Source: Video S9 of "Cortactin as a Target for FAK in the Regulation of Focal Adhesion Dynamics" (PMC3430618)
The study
The authors use mouse embryo fibroblasts lacking focal adhesion kinase (FAK), stably given back normal or mutant FAK tagged with GFP, to study how FAK and the actin-binding protein cortactin relate to focal adhesions (sites where the cell attaches to the matrix) and to cell movement.

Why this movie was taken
It is one of a set combining different FAK forms with different cortactin forms. Here the FAK is a kinase-inactive mutant ("KD", R454), and the cells were transfected with normal (wild-type) cortactin tagged with RFP. Green is GFP-FAK, used as a marker of focal adhesions; red is RFP-cortactin. Not every cell need carry the red protein. Cells were on fibronectin-coated glass, serum starved, then given growth medium with EGF (50 ng/ml) before imaging. Single merged two-colour panel, spinning disc confocal, 60X objective, one image every 2 min for 1 h. No clock or scale bar is visible in the first and last frames.

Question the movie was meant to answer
In cells with kinase-inactive FAK and added normal cortactin, where are the two proteins, and how do the focal adhesions and the cell behave over time?

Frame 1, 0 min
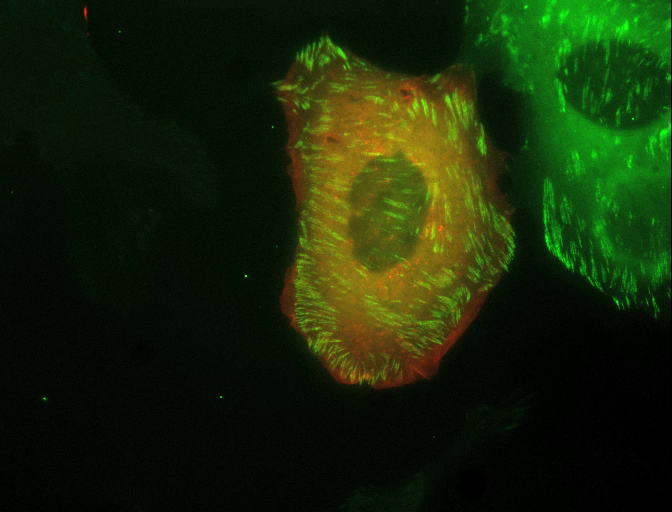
These fibroblasts grip fibronectin through focal adhesions, where clustered integrins connect to contractile actin bundles. To move, a cell must build new adhesions behind an advancing edge and dismantle older ones. FAK normally promotes that turnover through its kinase activity and its partnership with Src; cortactin binds Arp2/3 and stabilises branched actin at protruding edges. R454 FAK can still dock at adhesions but cannot phosphorylate its targets, so the movie asks whether adhesions can still turn over, and the cell still move, when normal cortactin is supplied.

At the start, the central cell is broadly spread and heavily anchored. GFP-FAK marks many elongated adhesions, densest near the margin but also present beneath the nucleus, so kinase activity is not needed for FAK to reach them. Their length and their number far from the edge suggest mature adhesions that persist, though one frame cannot show turnover. RFP-cortactin fills the cytoplasm, forms small spots around the nucleus (possibly endosomal actin), and stands out in thin marginal rims beyond the outermost adhesions, probably lamellipodia or ruffles. It shows no obvious enrichment in the adhesions themselves. These rims lie on several sides, so the cell has no clear single front. The neighbour, without detectable RFP-cortactin, has similar elongated adhesions and offers an informal comparison.

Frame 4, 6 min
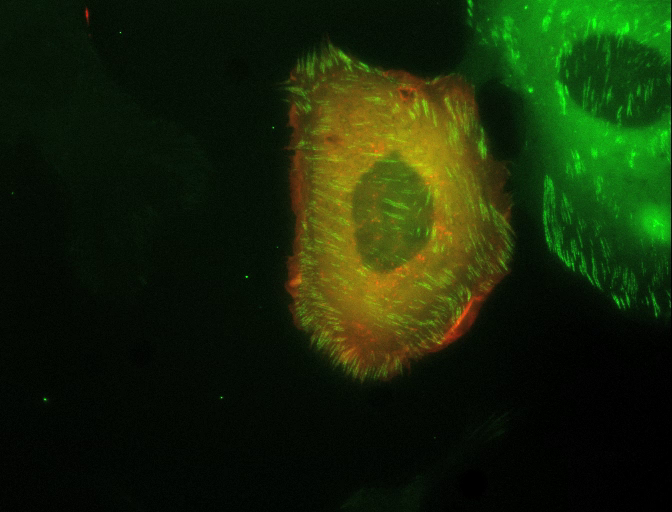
The central cell is remodelling its edge on several sides and has begun to give up adhesions in one region, so protrusion is active without net advance. Along the flank below its closest approach to the neighbour, the cortactin-rich rim broadens by 4 min and gathers into a sharp, bright fold by 6 min. This is probably a lamellipodium lifting and folding back as a ruffle, although newly recruited cortactin could add to the brightness. Meanwhile the adjacent end of the cell loses its smooth rim, leaving a spiky border with adhesions reaching almost to the edge; the lower part of the opposite flank also draws in.

Adhesion loss is regional. The large adhesions under the upper corner facing the neighbour blur and fade from their outer ends, and this corner starts to recede; about 40% of the adhesion area on that flank is lost by 6 min. Those under the nucleus thin much less, so general dimming cannot explain it: kinase-inactive FAK does not prevent local disassembly. The nucleus shifts only slightly. Cortactin still favours the rims and perinuclear spots over adhesions. The neighbour's adhesions barely change.

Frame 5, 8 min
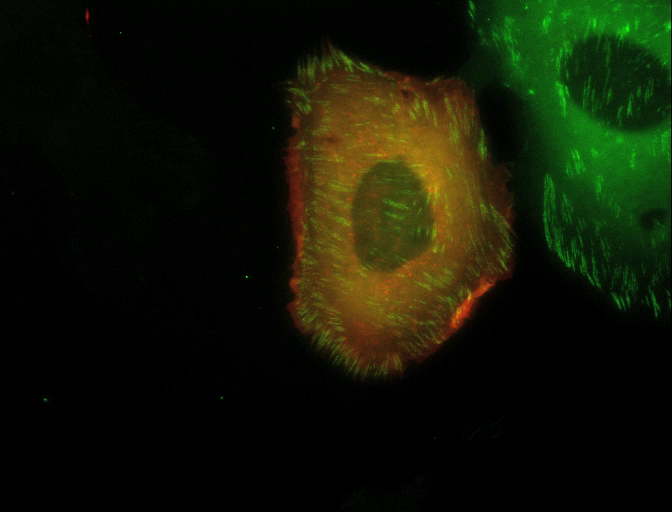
The central cell is now pulling back the protrusion that folded at 6 min, which strengthens the ruffle interpretation. The thin cortactin-rich sheet outside the fold has largely disappeared, leaving a thicker, bright band against the outer adhesions. The lamellipodium probably failed to attach firmly and was swept rearward by actin flow and contraction. Cortactin and FAK now overlap there, but a folded sheet lying above adhesions could explain this without recruitment into them. On the opposite flank, the cortactin rim becomes slightly broader and more continuous, so protrusion remains split between sides.

Most adhesions, including those beneath the nucleus, keep nearly the same pattern, while the upper corner facing the neighbour continues to recede, and the cell body does not advance. GFP-FAK looks dimmer in both cells, but the cell-free background drops with it, so this reflects the image level rather than adhesion disassembly. In the neighbour, a diffuse bright patch gives way to a dark, rounded hollow, possibly a vacuole or macropinosome, while its adhesions hold.

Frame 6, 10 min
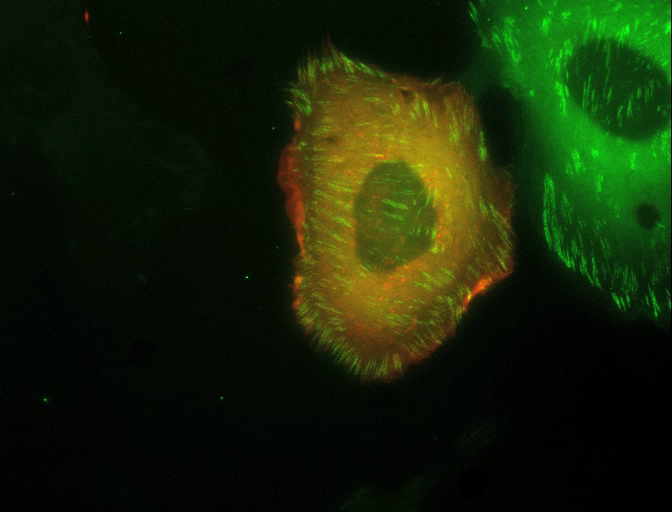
The central cell is shifting its protrusive activity from one side to the other. On the flank facing away from the neighbour, cortactin-rich membrane bulges outward past the outermost adhesions in the upper half, while the rim lower on that flank narrows. Branched actin assembly is probably driving this local sheet. A small FAK-marked streak inside it, faint at 6–8 min, is distinct by 10 min, with a fainter speck nearer the edge, so nascent adhesions may be forming within the protrusion. On the opposite side, the collapsed ruffle shortens toward the corner nearest the neighbour, and the margin there becomes concave, consistent with continued contraction.

Adhesions are being lost elsewhere at the same time. Those under the upper corner facing the neighbour have broken into faint, fuzzy streaks, leaving one compact adhesion at the flank's edge, and those between the nucleus and the lower margin are thinning. The ones beneath the nucleus still largely keep their pattern, and the nucleus moves only marginally. Kinase-inactive FAK therefore still allows adhesions to appear and disappear locally. The neighbour's hollow becomes rounder, fitting a vacuole, though similar faint dark discs elsewhere leave an optical shadow possible.

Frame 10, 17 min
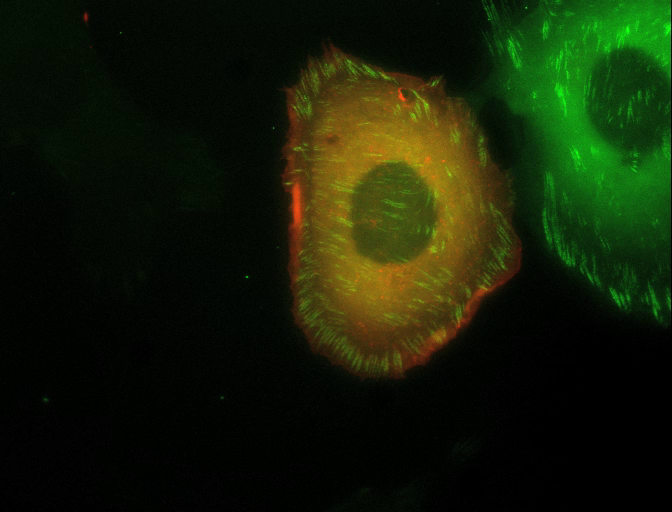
The central cell cycles branched-actin protrusions while it builds adhesions on one side and loses them on the other. On the flank away from the neighbour, the cortactin-rich bulge peaks at 12 min, then by 17 min compacts into a straight band at the margin. The FAK-marked streaks that formed inside it survive this collapse, and by 17 min one sits bright at the edge, so the failed lamellipodium leaves attachments behind. Opposite, the old ruffle has gone by 12 min. A fresh cortactin rim then builds and by 17 min wraps the corner nearest the neighbour, slightly beyond its adhesions.

The upper corner facing the neighbour keeps receding as the large adhesions beneath it dissolve to traces, fitting retraction once the anchors release. Adhesions under the nucleus thin, though many remain recognisable, and the cell body barely moves. Near the top margin, cortactin brightens along one side of the small dark hollow present since the start, suggesting an actin-coated macropinosome or membrane fold.

In the neighbour, the newer hollow travels to the nucleus by 14 min and shrinks, favouring a macropinosome or vacuole. The neighbour's nucleus also shifts away from the central cell and its upper margin recedes, with adhesions there rearranging while those on its lower edge hold.

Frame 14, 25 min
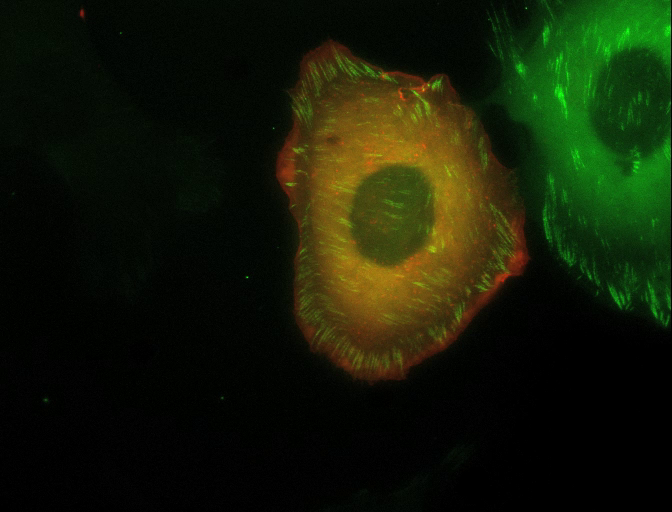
The central cell is relocating its branched-actin protrusions and re-anchoring them at several places at once. On the flank away from the neighbour, the compact cortactin band breaks up by 21 min and the margin there draws inward, while a new lobe bulges out just above it by 25 min. FAK-marked adhesions left by the earlier sheet lie within this lobe, and the one beside a cortactin-rich spot at 21 min has strengthened; these may anchor it, unlike the unattached ruffles.

The upper corner facing the neighbour reaches its most withdrawn state at about 23 min, then reverses: by 25 min a rounded, cortactin-rimmed lobe grows there, beside a bright new cluster of FAK at the top margin. At the corner nearest the neighbour, the cortactin-rich sheet widens until about 23 min, then crumples into bright folds. The lower margin likewise extends, then partly retracts. The spiky top corner regains a smooth cortactin rim, probably renewed lamellipodial growth.

Adhesions beneath the nucleus thin only slightly and those along the lower margin keep their pattern; the nucleus barely moves. The cortactin around the dark hollow lengthens into a strand toward the top margin, making a membrane fold likelier than a simple macropinosome.

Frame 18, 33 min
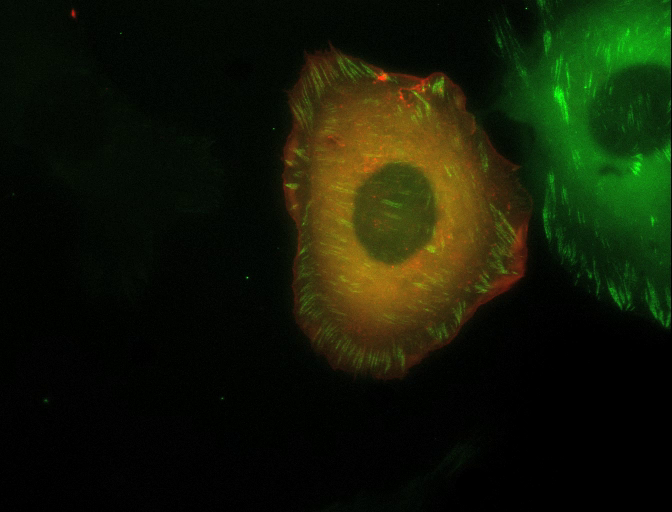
The central cell is extending two lobes on the side facing the neighbour while the lobe on the opposite flank fails. At the near corner, the crumpled folds pull inward until about 29 min, then a smoother cortactin-rich sheet refills the area. Just above it, a thinner sheet creeps toward the neighbour. Faint FAK streaks near its spiky edge may be young adhesions, so protrusion here may be starting to gain anchorage. The upper corner, previously withdrawn, keeps advancing as a rounded lobe, with the FAK cluster at its base growing brighter.

On the far flank, the lobe loses its cortactin and recedes in its upper part, but the adhesions within it thicken and now lie close to the margin, which begins to scallop between them. They probably limit how far the membrane withdraws without sustaining protrusion. The top corner also recedes and turns spiky again, while cortactin condenses into a bright spot along the top margin from 29 min, probably folded membrane.

Adhesions under the central nucleus continue to thin, to about half their starting area, while the peripheral band stays distinct; the cell body barely moves. In the neighbour, upper-edge adhesions slide slightly inward, suggesting contractile pull.

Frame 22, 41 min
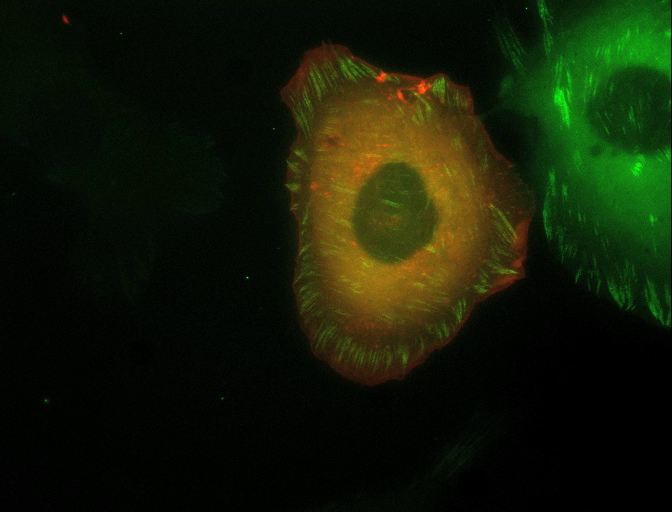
The central cell now pushes out at several corners while its nucleus stays put, so protrusion spreads the cell rather than moving it. The spiky top corner regains a smooth cortactin rim and widens away from the neighbour, most clearly from 39 min, and the lower margin extends a cortactin-rich sheet past its row of adhesions. The upper corner facing the neighbour also advances, and new FAK-marked streaks form in a row behind its rim, in the region that lost its large adhesions earlier. Local adhesion assembly therefore still follows protrusion here. Between these corners, the far flank draws back to a scalloped edge pinned at FAK-marked adhesions, which fits contraction between fixed anchors.

At the near corner, the sheet folds and pulls in by 37 min, partly refills, then folds again. A FAK-marked adhesion there becomes more distinct from 37 min, probably reinforced under tension. The thinner sheet above holds its ground, and its faint streaks suggest modest anchorage. Adhesions under the nucleus fade further. Top-margin cortactin collapses into compact clumps, and more perinuclear spots appear, possibly endosomal actin.

The neighbour's upper edge withdraws, leaving a faint patch and a thin strand toward the central cell, probably a retraction fibre. Its lower adhesions largely hold.

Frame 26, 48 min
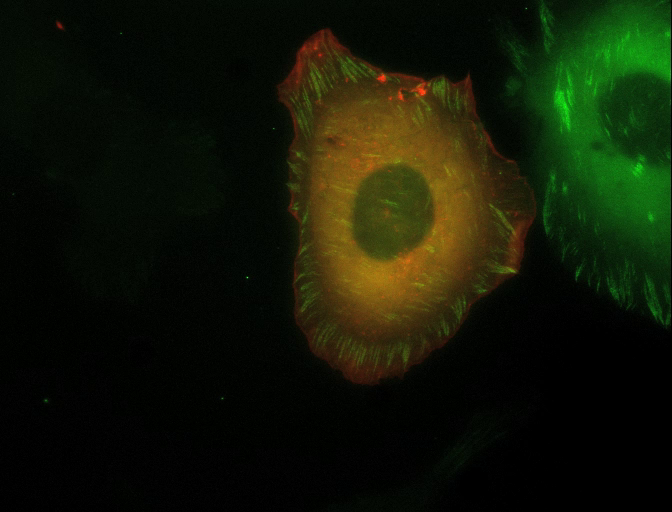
The central cell puts its strongest new protrusion into the two upper corners, while elsewhere its edge is held and shaped by existing anchors. The top corner advances steadily into a peak, then gathers bright cortactin folds by 48 min, suggesting that part of the sheet is already ruffling. The FAK-marked adhesions stay fanned out behind it, with none clearly formed in the newest membrane, so Arp2/3-driven growth here probably outruns anchorage.

The upper corner facing the neighbour also pushes outward and becomes a spike from 46 min, as the membrane just beside it draws slightly in. The row of adhesions behind it persists, so growth and tethering probably shape this point together. At the near corner, the folded sheet draws in until the margin comes to a point at the FAK-marked adhesion noted earlier, consistent with an anchor resisting contraction. The thinner sheet above keeps its position.

The nucleus barely shifts and the remaining adhesions beneath it fade a little more. The neighbour's nucleus edges farther away, and its thin strand fades from 45 min, as expected if a retraction fibre detached, though dimness could hide it.

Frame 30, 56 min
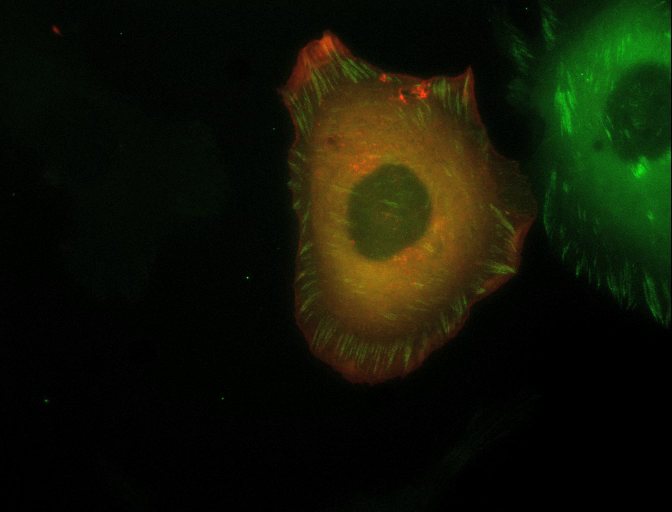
The central cell's strongest protrusion has stalled, and contraction against fixed anchors now shapes most of its edge. The top corner stops advancing after 48 min. Its shoulder facing away from the neighbour pushes out briefly at 50–52 min, folds and shrinks back, and cortactin gathers into brighter folds near the tip by 56 min. This suggests the sheet is ruffling backward, as earlier ones did, while the adhesions fanned out behind it stay put.

Facing the neighbour, the margin between the upper spike and the thin sheet becomes more deeply concave. A FAK-marked streak grows clearer within the spike, supporting the idea of a tethered point, perhaps reinforced under tension. The thin sheet keeps its position but loses much of its cortactin rim, so it probably persists with little new branched actin. Just below the anchored point at the near corner, a small cortactin-rich sheet swells from 54 min.

Perinuclear cortactin spots become more prominent, possibly endosomal actin. The nucleus shifts only slightly away from the neighbour, whose own nucleus continues to edge away. Peripheral adhesions in the central cell largely hold over these minutes, while few remain distinct beneath its nucleus.

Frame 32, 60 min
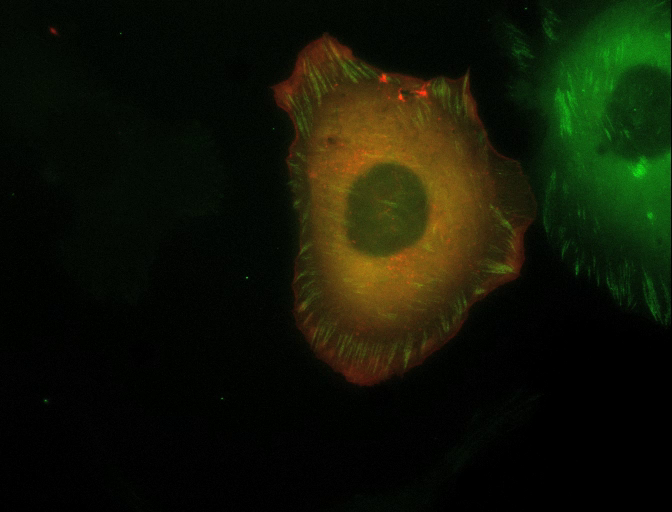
The central cell ends the hour still relocating its protrusion rather than travelling. Beside the stalled top corner, the shoulder facing away from the neighbour pushes out again as a small cortactin-rich lobe, rimmed by 58 min and filled with stronger cortactin by 60 min, probably fresh Arp2/3-driven growth starting to fold. No clear FAK-marked adhesion has formed inside it. The lower margin also fills with cortactin beyond its row of adhesions. The folds at the peak disperse while its tip holds, so ruffling did not lead to retraction there.

Facing the neighbour, the upper spike narrows around its FAK-marked streak, fitting membrane drawn in along a tether. The thin sheet persists, and perinuclear cortactin spots become less conspicuous. The nucleus drifts slightly away from the neighbour.

Over the hour, adhesions beneath the nucleus fell to about a fifth of their starting area, while the peripheral band stayed distinct. The upper corner facing the neighbour lost its old adhesions, withdrew and grew back with new ones. In this cell, then, kinase-inactive FAK with added normal cortactin accompanies lively edges, slow but real adhesion remodelling and almost no net movement. One cell cannot assign that behaviour to either protein.

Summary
Integrin adhesions marked by GFP-FAK tie the fibroblast's contractile actin to fibronectin, while branched actin, where RFP-cortactin gathers, probably pushes the edge outward. The central cell's lamellipodia grew, folded and withdrew at changing sites: beside the neighbour at 4–8 min, on the opposite flank at 10–17 min, at several places by 25 min, and at the top corner from 39 min, with a side lobe at 50–52 and again at 58–60 min. Between anchored points the margin became concave, consistent with contraction. The cell and its nucleus ended almost where they began.

Adhesions remodelled slowly and regionally. The upper corner facing the neighbour lost its large adhesions over about 17 min and withdrew until 23 min; it then grew back to nearly its original reach by 56 min, with new adhesions behind it. On the far flank, adhesions that formed inside the 10–12 min sheet outlived it and later pinned the margin. Interior adhesions thinned steadily, those under the nucleus to about a fifth of their starting area. The lower peripheral adhesions kept their contrast against the local background, so uniform bleaching or blur does not explain this, although a brighter cell body could exaggerate the loss.

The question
The movie answers partly. Kinase-inactive FAK localises to focal adhesions throughout, and also to the cytoplasm. Cortactin occupies the cytoplasm, protruding rims, folds and perinuclear spots, without clear enrichment in adhesions; weak streaks run along some peripheral ones, but signal leaking between colours could contribute. Adhesions are slow yet not static: on average about two thirds of the adhesion area is still occupied about 20 min later, with the fastest loss at the start. In the set's movie of normal FAK with normal cortactin, about a third is still occupied and the cell shifts roughly nine times as far, as expected if FAK activity speeds turnover. With mutant FAK and the 3YE cortactin, about half is still occupied. These are one field each, and cell shape and brightness differ, so they suggest rather than establish an effect of either protein. In other cells, the FAK–Src complex phosphorylates cortactin, weakening its binding to FAK and favouring its turnover at adhesions (PMC3245448), which is not reported here.

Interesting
1. The central nucleus changes from angular and notched (0–4 min) to a smooth oval by about 12–17 min, while adhesions on the upper flank dissolve and interior ones thin; its outline later becomes about a tenth smaller. Central tension may be falling and the cell body thickening. Confidence in the shape change is high, in the cause low. TIRF imaging of paxillin, cell-height measurement and traction force microscopy would test it.

2. Cortactin around the dark hollow near the top margin, present from the start, forms a strand (25 min), then compact clumps that remain at 48 and 60 min, outlasting most ruffles. They could be collapsed membrane, stalled macropinosomes or actin-rich matrix-degrading structures. Their persistence is clear, their identity uncertain. Dextran uptake, Tks5 and actin labelling, and fluorescent-matrix degradation would separate these.

3. The thin sheet facing the neighbour persists at 48–60 min with only a faint cortactin rim, while the neighbour's upper edge and nucleus shift away. Sparse adhesions may hold the sheet without much branched actin, and the neighbour may be responding to proximity. I am moderately confident about the sheet, less about the response. Arp2/3 inhibition and comparison with isolated cells would test these.

